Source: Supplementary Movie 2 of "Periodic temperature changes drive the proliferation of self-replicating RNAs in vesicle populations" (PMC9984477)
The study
The authors encapsulate catalytic RNAs (ribozymes) and their substrates in separate populations of giant unilamellar vesicles (GUVs) made of the phospholipid POPC, as protocell models, and test what cycles of freezing and thawing do to the vesicles and their contents. No living cells are involved.

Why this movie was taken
It is a control-type observation of the vesicles themselves, with dye instead of RNA, around the moment of freezing. Liquid nitrogen was poured into wells surrounding the sample well while the plate stayed on the confocal microscope (40x dry objective). GUVs contained 900 mM sucrose and 3 µM Alexa Fluor 568 NHS ester; the outer solution was 900 mM glucose. Red is the membrane lipid dye Atto 647N-DOPE. Blue is presumably the Alexa Fluor 568 signal (the caption does not name this colour). The paper identifies dark, non-fluorescent background areas as ice crystals. Single panel; printed clock from 95 s to 145 s; time-lapses were typically taken at 1 s intervals. A scale bar is drawn, but its length is not stated in the available text.

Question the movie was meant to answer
What happens to the GUVs, including their size, while the surrounding solution freezes?

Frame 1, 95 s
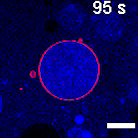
The system is a protocell reduced to its container: a giant vesicle whose POPC bilayer, marked by Atto 647N-DOPE, encloses sucrose and, presumably, the Alexa Fluor 568 signal. Bilayers of this kind let water cross within seconds but hold back sugars and charged dyes far better, so vesicle volume follows osmotic balance. Here 900 mM sucrose inside nominally matches 900 mM glucose outside. Ice excludes solutes, so freezing outside should concentrate the remaining liquid and pull water from the lumen. The experiment asks whether the vesicle then shrinks, deforms, leaks or breaks.

At 95 s the large vesicle is intact and close to osmotic balance: its membrane forms a smooth, nearly circular outline with no dents, and the lumen holds evenly spread dye well above the surroundings, so the barrier is working. The patchy look of the rim is probably coarse pixel sampling rather than lipid domains, which POPC alone would not form. One small vesicle or bud touches the membrane and another lies beside it. Dye-bright bodies without a clear rim are probably vesicles out of focus. The dark, rounded area below could be early ice, but a dye-free object would look similar; no ice front has reached this vesicle.

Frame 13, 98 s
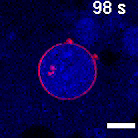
The vesicle is most likely holding its volume; what narrows, by about 5% in three seconds, is the section through it, which stays smooth and circular. The structures on and around it are exchanged as it narrows: the free small vesicle beside it fades out, Atto 647N-DOPE-rich buds appear along the rim from 96 s, and a membrane cluster comes into view within the outline by 97 s. A focus moving away from the equator would do all of this, so the buds and cluster were probably there already and need not be surplus bilayer folded away by shrinkage.

The dye argues the same way. If the whole sphere had narrowed by 5%, it would have lost roughly 15% of its volume and its trapped dye would be about 17% more concentrated. Instead the lumen dims by about an eighth, in step with the liquid outside, so both are probably just viewed at a less favourable depth, and there is no sign of gross leakage. A darker patch beside the vesicle has an indistinct edge, and nothing yet shows that it is ice.

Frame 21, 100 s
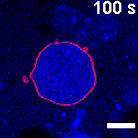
The vesicle stops behaving as a taut sphere. By 99 s its lower membrane is drawn into flat facets meeting at corners, and by 100 s one flank has pulled into a blunt point with straight to slightly hollow sides. The point faces a small free vesicle only a short gap away, so a thin tether or local adhesion may be pulling there, though no link is resolved. A fluid POPC bilayer under even pressure rounds up, so corners imply local forces and some spare membrane. Liquid flow or a jolt to the sample could supply them, since the vesicle also shifts in these seconds; no ice edge lies against the facets.

By 100 s the internal cluster has gone, while the small free vesicle and the dye-filled bodies below resemble those of 95 s, so the focus is probably back near that height. At this roughly matched level the section is about 5% wider than at 95 s, and about 10% wider than at 98 s. The vesicle has therefore spread in this plane rather than shrunk, though flattening could do that without a volume change. The bilayer still looks continuous and the lumen keeps its dye, so deformation comes without visible rupture.

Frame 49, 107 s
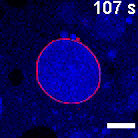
The vesicle recovers from its distortion: by 101 s the blunt point and most facets are gone and the membrane is nearly round. If this is the same section, the bilayer is still fluid and sealed, and whatever pushed or pulled on it has let go. However, the neighbouring bodies and rim buds are replaced in that same second, so a focal jump probably contributes, and the corners may persist at another height.

From 102 to 107 s the section widens by roughly 8%, the opposite of progressive osmotic shrinkage. Water entry could do this, but so could focus drifting toward the equator or flattening, and a nearby dye-filled body shrinks and fades meanwhile, favouring drift. By 107 s the vesicle is slightly oval with flatter flanks, perhaps renewed squeezing. A dye-free rounded patch beside it persists from 101 s and may be ice, though it barely grows and does not touch the membrane. The lumen keeps its dye throughout, so no gross leak is evident.

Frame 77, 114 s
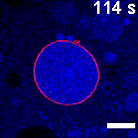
The vesicle is not shrinking; it stays spread out in this plane while its bilayer relaxes toward a circle. The flatter flanks of 107 s round out, and the section widens by only about 3% in one direction and hardly changes in the other. The lumen keeps its dye, so the barrier still holds.

At 112 s, Atto 647N-DOPE-rich buds stud the rim and specks appear inside, much as at 96 s, yet by 114 s the earlier bud and its two dye-filled neighbours are back. Structures that swap and return like this lie at different heights, so the focus jumped. The 112 s view also allows a fairer comparison: with similar landmarks in view, the section is about 9% wider than at 96 s, so much of the widening is real. Swelling by that much in every direction would dilute the dye by over a fifth, but the lumen looks no weaker against its surroundings. Flattening fits better: a sphere squashed this far at constant volume needs only about 1% extra membrane. What might flatten it is not visible.

The rounded dye-free patch shifts with the vesicle but does not grow, which weakens the case that it is advancing ice.

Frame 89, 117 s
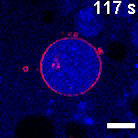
The vesicle stays sealed and round while its section narrows at each step from 114 to 117 s, by about 8% overall. If the whole sphere had shrunk that much, it would have lost over a fifth of its volume and its trapped dye should be about 30% more concentrated, yet the lumen does not brighten. The focus moves too: at 116 s, Atto 647N-DOPE-rich buds and an internal membrane cluster replace the previous surroundings, much as at 96 to 97 s, and their return suggests that they are lasting structures.

Focus may not explain everything. At 116 s the section is about 6% narrower than at 112 s, when similar buds and internal specks were in view, so the vesicle is probably also losing the extra width it had gained and rounding back up. At 117 s it remains slightly wider than at 98 s with similar landmarks, so there is no net shrinkage.

Small dye-free bodies come into focus near the vesicle at 115 s. Such bodies have been in view since about 104 s, often with a dye-bright rim around a dark core. Oil droplets or other dye-coated bodies fit that better than ice, but their identity is open. By 117 s a broader, blurred dark area lies beside the vesicle, without denting the membrane.

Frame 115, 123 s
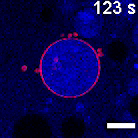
The vesicle does not leak, and it settles into a rounder shape without clear evidence of water loss. At 118–120 s, with its dye-filled neighbours back in view, its section is about 5% narrower than at 114 s and nearly circular instead of slightly oval. At this roughly matched height the change is lasting, not just focus; yet the lumen does not brighten, so an earlier flattening that has relaxed explains it better than shrinkage.

The section then narrows only slightly by 123 s. As it narrows, the rim buds, internal membrane cluster and free small vesicle seen at 117 s return, some of them step by step, so the focus is drifting back to a similar height. At that level the section is the same as at 117 s to within about 2%, and at 121–122 s it is within about 2% of its width at 95–96 s. Net water balance is therefore holding.

Dye-free bodies without a labelled membrane lie around the vesicle. The one nearest it is sharp-edged at 118–120 s but has hardly changed size since 101 s. Ice crystals in chilled sugar solution would be expected to grow or melt, so these rounded bodies are probably not ice, and freezing has probably not reached this field.

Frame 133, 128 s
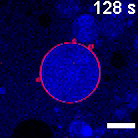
The vesicle still shows no lasting water loss, and its bilayer stays sealed and round. From 123 to 126 s its section narrows by about 4%, then holds at 127 s. In the next second it widens by about 5%, as the internal cluster vanishes and a different set of Atto 647N-DOPE-rich buds appears on the rim. Such a sudden swap points to another focus jump, not swelling. The buds at 128 s resemble those at 121 s, and the section differs by only about 1%. A volume change of several percent could still escape detection.

The liquid beside the vesicle has not frozen solid: by 127 s the free small vesicle has slid past the large one by roughly a fifth of the latter's diameter, while a lasting rim bud keeps its place, so the large vesicle has not simply rotated. Slow flow probably carries the small vesicle.

The rounded dye-free bodies drift roughly with the large vesicle and grow no more than before, beyond what focus changes explain, so they remain poor candidates for ice. The lumen retains its dye, so these neighbours have not caused obvious leakage.

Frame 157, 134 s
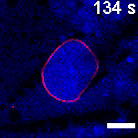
Ice has probably now reached the vesicle and is squeezing it. Through 132 s the bilayer stays nearly round; at 131 s, with the two dye-filled neighbours in view, the section is about 5% narrower than at 118–120 s, but without clear brightening of the lumen, so any earlier water loss was small. Long dye-free bands enter at 133 s, some already close to one flank, and by 134 s they lie along both sides of the vesicle, with dye-bearing channels between them. This pattern fits ice lamellae pushing solutes into the remaining liquid. The flank beside one band flattens and ends in a sharp corner, the signature of a local push on a fluid membrane.

Within one second the vesicle narrows by about 15–20% across the squeeze without lengthening clearly, so its section loses roughly 10–15% of its area. Water loss into the concentrating liquid could contribute, but bulging out of plane or a focus shift could do the same. The lumen keeps its dye, dimmer toward the pressed side, so there is no gross rupture. These bands appear and spread within a second or two, unlike the older rounded bodies, which makes those weaker candidates for ice.

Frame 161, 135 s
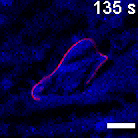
The vesicle has probably ruptured: within about a second its bilayer goes from a closed, squeezed outline to an open one, and its lumen loses most of its dye contrast. Atto 647N-DOPE still traces the far flank, a hooked end and a sharp spike, but a wide gap separates the two membrane ends on the side facing the broad dye-free band. A dye-bright strip lies across that gap with no membrane around it, as expected if the contents are spilling out, though freeze-concentrated outside dye could add to it. The torn outline reaches about 1.4 times the original diameter, so growing ice probably pulled and sheared it; lipid bilayers generally break after only a few percent area stretch [PMC8564416].

Dye-poor streaks now cross the former lumen, much like those outside, suggesting that ice has grown inside or entered. Tilted membrane could hide part of the gap, but the dye loss supports a real opening. Micrometre-sized pores in phosphatidylcholine vesicles close in about 50 ms [PMC8188222], so ice may be pinning the edges, or cold may have stiffened the POPC, which gels between about −7 and −2 °C [PMC9718810]. At this section, the vesicle fails mechanically without clear prior gradual shrinkage.

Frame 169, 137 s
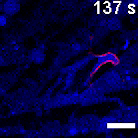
The vesicle is reduced in this section to a membrane remnant between ice bands. By 136 s, the long flank and hooked end have lost their Atto 647N-DOPE signal, leaving the spike and a short curved patch. The broad ice band and the dye-bright strip along it hardly change in that second, so the focus has stayed close to the same height and the loss is probably real: torn bilayer has recoiled or been carried out of the section. The dye agrees. The former lumen, still somewhat brighter than its surroundings at 135 s, keeps fading toward their level through 137 s while the surroundings change little. Both support rupture with release of contents.

By 137 s the spike has become a longer, hooked finger, its tip displaced outward and its concave side wrapped around a dye-free pocket. Ice growing there probably bends it. Dye stays brighter between its two membrane sheets than across the former lumen, suggesting a trapped remnant of lumen or freeze-concentrated liquid; whether its base is sealed is unresolved. Dye-poor streaks persist and sharpen through the former lumen, supporting ice there.

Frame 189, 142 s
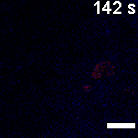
The surviving membrane is still fluid and encloses at least one dye-holding compartment. From 137 to 139 s the tip of the finger swells into a rounded bulb joined by a narrower neck, its lumen brighter than the surroundings. Ice pressing on the neck may be squeezing liquid into it, though a changing section could contribute. Rounding argues against my suggestion that cold had stiffened the POPC. Meanwhile the rest of the former lumen fades almost to the level of the liquid outside, so most of the original contents have left this section. From 138 s a second membrane-bound vesicle comes into view beyond the broad ice band.

At 140–141 s Atto 647N-DOPE fills a bent body instead of outlining it, and a small round body appears where the thin membrane tail ended. It could be a pinched-off vesicle or the cap of a lobe joined at another height. The ice-band pattern fades meanwhile, so the focus is probably grazing membrane caps, not showing collapse. Such caps suggest closure at this height, as if torn bilayer has resealed around part of its contents.

By 142 s both dyes fade together across the field, more consistent with focus or light loss than vesicle destruction; volume and final integrity cannot be judged.

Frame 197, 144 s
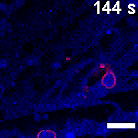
The vesicle survives freezing as at least one rounded, dye-holding compartment between ice bands, most likely a resealed fragment of the ruptured original. The bent membrane body returns at 143 s where it was before both dyes faded, so that fade was loss of focus or light, not destruction. By 144 s one of its lobes is cut as a teardrop with an apparently continuous Atto 647N-DOPE outline, its narrow end leading into the bend beside a dye-free pocket. The bulb seen at 139 s has probably come back into focus. A closed bulb does not argue against rupture at 135 s: the former lumen around it now holds no more dye than its surroundings, and neutral POPC vesicles are known to reseal after visible pores [PMC8188222].

The small round body shows a membrane ring at 143 s but only specks at 144 s, so it is a shallow vesicle or lobe whose connection lies unresolved. The bulb's lumen is only modestly brighter than the nearby channels: dye may have leaked, or ice may have concentrated outside dye there. The second vesicle beyond the broad ice band is rounded and also holds dye, so squeezing is uneven.

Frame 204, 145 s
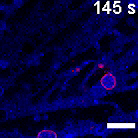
The surviving compartment closes into a nearly round, dye-filled vesicle between the ice bands, so its bilayer is still sealed as far as this section shows. The narrow end of the teardrop is gone: the Atto 647N-DOPE outline is about 8% wider but no taller. Its lumen now stands out more clearly from the channels. That weakens the leakage I allowed for at 144 s, since it has kept at least part of its dye. Membrane specks nearby change in the same step, so the focus has probably moved to a wider part of the bulb, below its neck; the neck may have pinched off, but this does not show it.

The broad ice bands keep their place while thin dye-bearing channels sharpen between narrower ones, and the second vesicle beyond the band stays smooth and dye-filled. Freezing here has therefore reshaped and perhaps divided the vesicle without destroying it. With other lobes possibly out of plane, its total volume change remains unknown.

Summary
A POPC bilayer passes water readily but largely retains sugar and dye, so the vesicle's volume follows osmotic balance and its shape follows membrane tension and outside forces. From 95 to 132 s the large vesicle stays sealed and dye-filled. Many width changes come from focus shifts, but not all: it facets at 99–100 s, is still about 9% wider at 112 s than at 96 s with similar landmarks in view, and rounds back by 118–120 s. The dye is neither diluted nor concentrated, so this is best read as transient flattening, not volume change.

At 133–134 s, dye-free bands, probably ice lamellae, sweep past and squeeze it into a cornered shape. By 135 s its outline is open in this section and most of the lumen's dye contrast is gone; by 136 s most of its membrane has left the section although the ice pattern barely moves. It has therefore probably ruptured and spilled contents. The remaining spike bends into a dye-holding finger around a dye-free pocket (137 s) and swells into a bulb (139 s). After lost focus or light near 142 s, a closed, nearly round compartment lies between the bands at 145 s. Freezing thus acts here mainly by tearing the vesicle, part of which reseals smaller, as the authors' caption also describes.

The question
Largely answered for one vesicle. It shows no clear net shrinkage until ice arrives (at comparable heights, 95 and 128 s agree within about 1%). It is then squeezed, stretched and opened in section within about two seconds (134–135 s). The closed compartment at 145 s is about a quarter of the original diameter, so if spherical it holds roughly 2% of the original volume. The size loss follows rupture and dye loss, which favours a resealed fragment over osmotic shrinkage, although a lobe or off-centre section remains possible. A dye-filled vesicle also persists beyond the band, with its history unseen. One plane, one tracked vesicle and no thaw leave total volume and lasting integrity open.

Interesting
1. The final compartment's dye is about as bright as the original lumen's. Had the whole vesicle shrunk to 2% volume while keeping its dye, concentration would rise about fifty-fold. Most contents therefore probably escaped at 135–139 s, when the former lumen faded to the level outside, although quenching or other lobes could mislead. Fast z-stacks, calibrated intensity and a second dye outside would test this. Confidence: moderate to high.

2. The membrane rounds into a bulb among ice bands (139, 145 s), suggesting that POPC stays fluid in unfrozen channels, which would allow resealing. Confidence: moderate for fluidity, low for division. Photobleaching recovery with a local temperature probe would test fluidity; 3D imaging through thaw would test division.

3. The vesicle facets and spreads at 99–114 s, about twenty to thirty seconds before the bands appear. At 100 s its point faces a small free vesicle, so a tether could pull there; flow or a jolt to the plate could also contribute. Rounded dye-free bodies nearby, some dye-rimmed, do not clearly grow and are probably not ice. Confidence: low for the cause. Polarised-light imaging, flow tracers and a chilled but unfrozen control would separate these.

